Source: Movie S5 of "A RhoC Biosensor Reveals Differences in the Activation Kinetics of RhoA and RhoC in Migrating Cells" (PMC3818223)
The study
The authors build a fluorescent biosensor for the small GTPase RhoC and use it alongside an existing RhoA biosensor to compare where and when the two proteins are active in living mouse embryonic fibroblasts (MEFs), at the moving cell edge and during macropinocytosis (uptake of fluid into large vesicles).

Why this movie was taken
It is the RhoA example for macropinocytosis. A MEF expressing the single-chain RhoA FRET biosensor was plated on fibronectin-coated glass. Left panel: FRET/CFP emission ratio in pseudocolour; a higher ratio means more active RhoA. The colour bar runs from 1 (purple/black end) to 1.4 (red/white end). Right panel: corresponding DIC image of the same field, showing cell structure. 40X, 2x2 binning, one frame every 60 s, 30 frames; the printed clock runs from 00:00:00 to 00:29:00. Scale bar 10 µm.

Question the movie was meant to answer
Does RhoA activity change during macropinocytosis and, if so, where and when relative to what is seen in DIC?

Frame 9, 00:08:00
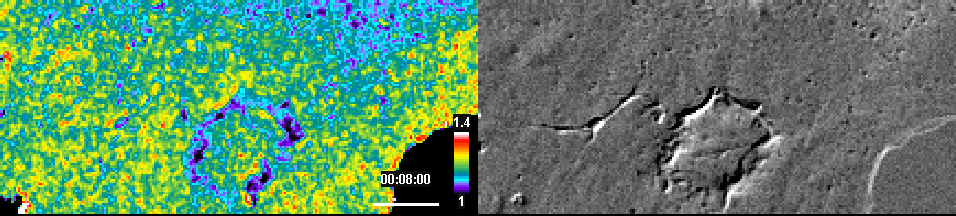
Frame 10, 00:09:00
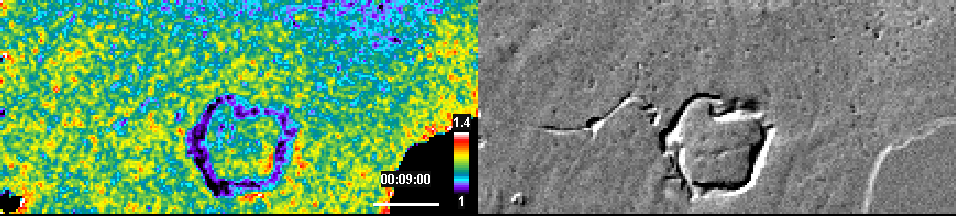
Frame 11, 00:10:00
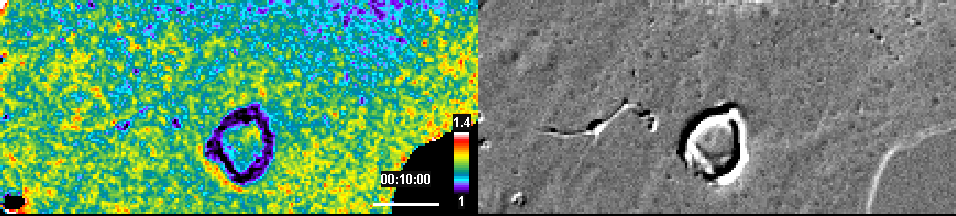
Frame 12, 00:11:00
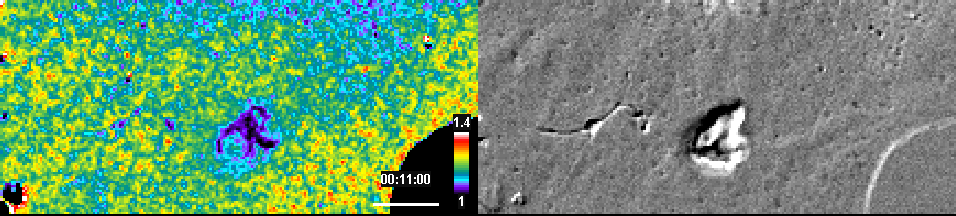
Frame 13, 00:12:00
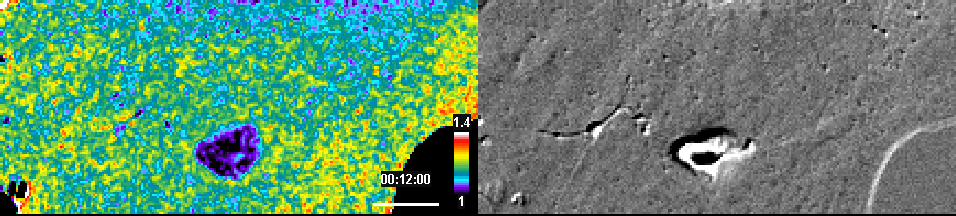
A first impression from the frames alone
RhoA reading flips sign in two steps: abrupt loss of the low state with the collar, then a slower rise on the vesicle. Frames: the ruffle wall reads low from assembly through compaction. Between 13 and 14 min the thick collar vanishes in DIC and the low ring goes with it. The vesicle is already slightly above its surroundings at 14 min, then climbs to about 16 min. Established: RhoA activation after macropinosome closure has been reported, so the high phase alone is not new. Inference: the less expected part is the deep, wall-confined low phase and its loss in step with collar loss. One reading is a RhoGAP carried by the ruffle actin network that leaves when the actin disassembles, followed by separate, slower GEF recruitment. This is one event sampled once a minute.

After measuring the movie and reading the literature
Low RhoA in ruffle, then high on vesicle
In one filmed event, a mouse cell's RhoA sensor reads low in the wall of a fluid-swallowing ruffle and high on the new vesicle once the wall is gone; the paper already reports both phases, and a separate slower second step is not established.

The tests that would settle the cause cannot be run here: there is no inactive-sensor movie, raw channel, actin marker, sealing dye or second RhoA event. What follows is one event of one.

When this fibroblast makes a circular dorsal ruffle and closes it into a macropinosome, the RhoA sensor reads low in the wall and then high on the vesicle. I recovered the ratio from the colour bar. The low area leaves the noise floor at 6-7 min, as relief appears in DIC, peaks at 9 min and lasts until 13 min. At 14 min it is back at the floor (2071 to 435 px), in the same one-minute gap in which the collar disappears. It follows DIC relief across frames, as any property of a thick ruffle would. The vesicle is above its surroundings from 14 min to the end.

The reader's slower second step does not hold up. Averages over the whole vesicle climb from 14 to 16 min, but the core is already +0.108 at 14 min, close to its later +0.117 to +0.171 given noise of about 0.02. The climb is mainly in the surround, which starts slightly low. A collar remnant, or one quick transition caught midway, explains this as well as late recruitment.

The biology is published. The source paper says that RhoA is attenuated in the actin-rich ring and bursts on the vesicle after closure, and credits an earlier report for both. So the low phase, which the reader thought less expected, is known too. The same paragraph carries a caution: the T19N sensor still shows 15.66% change against 29.35% for wild type. About half of the vesicle reading may therefore not be activation. Thick structures read low and thin edges high in the RhoA images, thin-region bias is described, and RhoC vesicles also carry high and low patches. Against a wholly optical cause are the wild-type excess and the high RhoC ring. Channel lag is unlikely, because both channels were recorded together.

A RhoGAP leaving with actin, followed by a GEF, is untested. Fig 2B does not help with timing: RhoA ratio panels five and six look exchanged relative to DIC, by eye and by granule spacing. Fig 1 shows only sensor validation.

Repetition cannot be tested: none of three other movies opened holds a RhoA macropinocytosis event. Faster imaging with a T19N sensor in both ring and vesicle would decide.

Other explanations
1) Thickness/background effect as the whole cause, about 20%; as a part, likely. For: T19N residue; geometry-following sign in RhoA movies; low signal and background error bias thin-region ratios (PMC8418531); mixed signs on RhoC vesicles. Against: wild-type excess over T19N; opposite RhoC ring sign, though sensor, cell and background differ. Needs raw channels; not available.
2) Timing only: one fast transition sampled every 60 s, or a collar remnant around a small hot spot at 14 min. Favoured over a separate slow step (about 75% for the timing), because the core is already high at f15 and only the surround climbs.
3) Channel lag or misregistration, <5% for the main effect: simultaneous two-camera acquisition with alignment, ring low on all sides. Thin high fringes beside the ring in f8-f11 may be residual misregistration.
4) Drift, bleaching, display: field median moves only 1.166 to 1.143 and local background is subtracted; clipping understates the low phase.
5) RhoGAP leaving with actin, then a GEF arriving: possible, untested, about 7%.

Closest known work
PMC3818223 (opened, source) is nearest: same event, same low ring and later vesicle burst, with T19N control. Left as new: only the frame-by-frame timing of one event, and its two-step reading is not established.
PMC4179697 (opened): review; RhoA burst follows closure, RhoC active before; no ring attenuation in the passages read.
PMC5380344 (opened): in efferocytosis RhoA rises 6 to 2 min before cup closure (n=10); different process, opposite timing.
PMC8418531 (opened): ratio artefacts in thin, low-signal regions; basis of the main rival.
Pertz et al. 2006, Nature 440:1069 (not opened, not returned by search): cited by the source for both phases.
PMC4634337 (abstract only): RhoGAPs end actin assembly at large phagocytic cups via Rac/Cdc42, not RhoA.
PMC12756398 (abstract only): ARAP1 restrains RhoA in lymphocytes; different structure.

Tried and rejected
My first version called the 14-16 min climb a real feature of the vesicle; the core/surround test went against that and I withdrew it. Automatic DIC segmentation took the whole field (discarded) and then too much surroundings (rough check only). DIC hulls drift after f22 and are unused. Hot-spot area leaks into neighbours in f17, f20, f22. S6 colour inversion is approximate (LUT error 13.7 RGB units against about 2), used for sign only. Directory listing to fetch the figure file returned nothing. S3, S4, S7 not opened: captions describe edges and sampling windows.

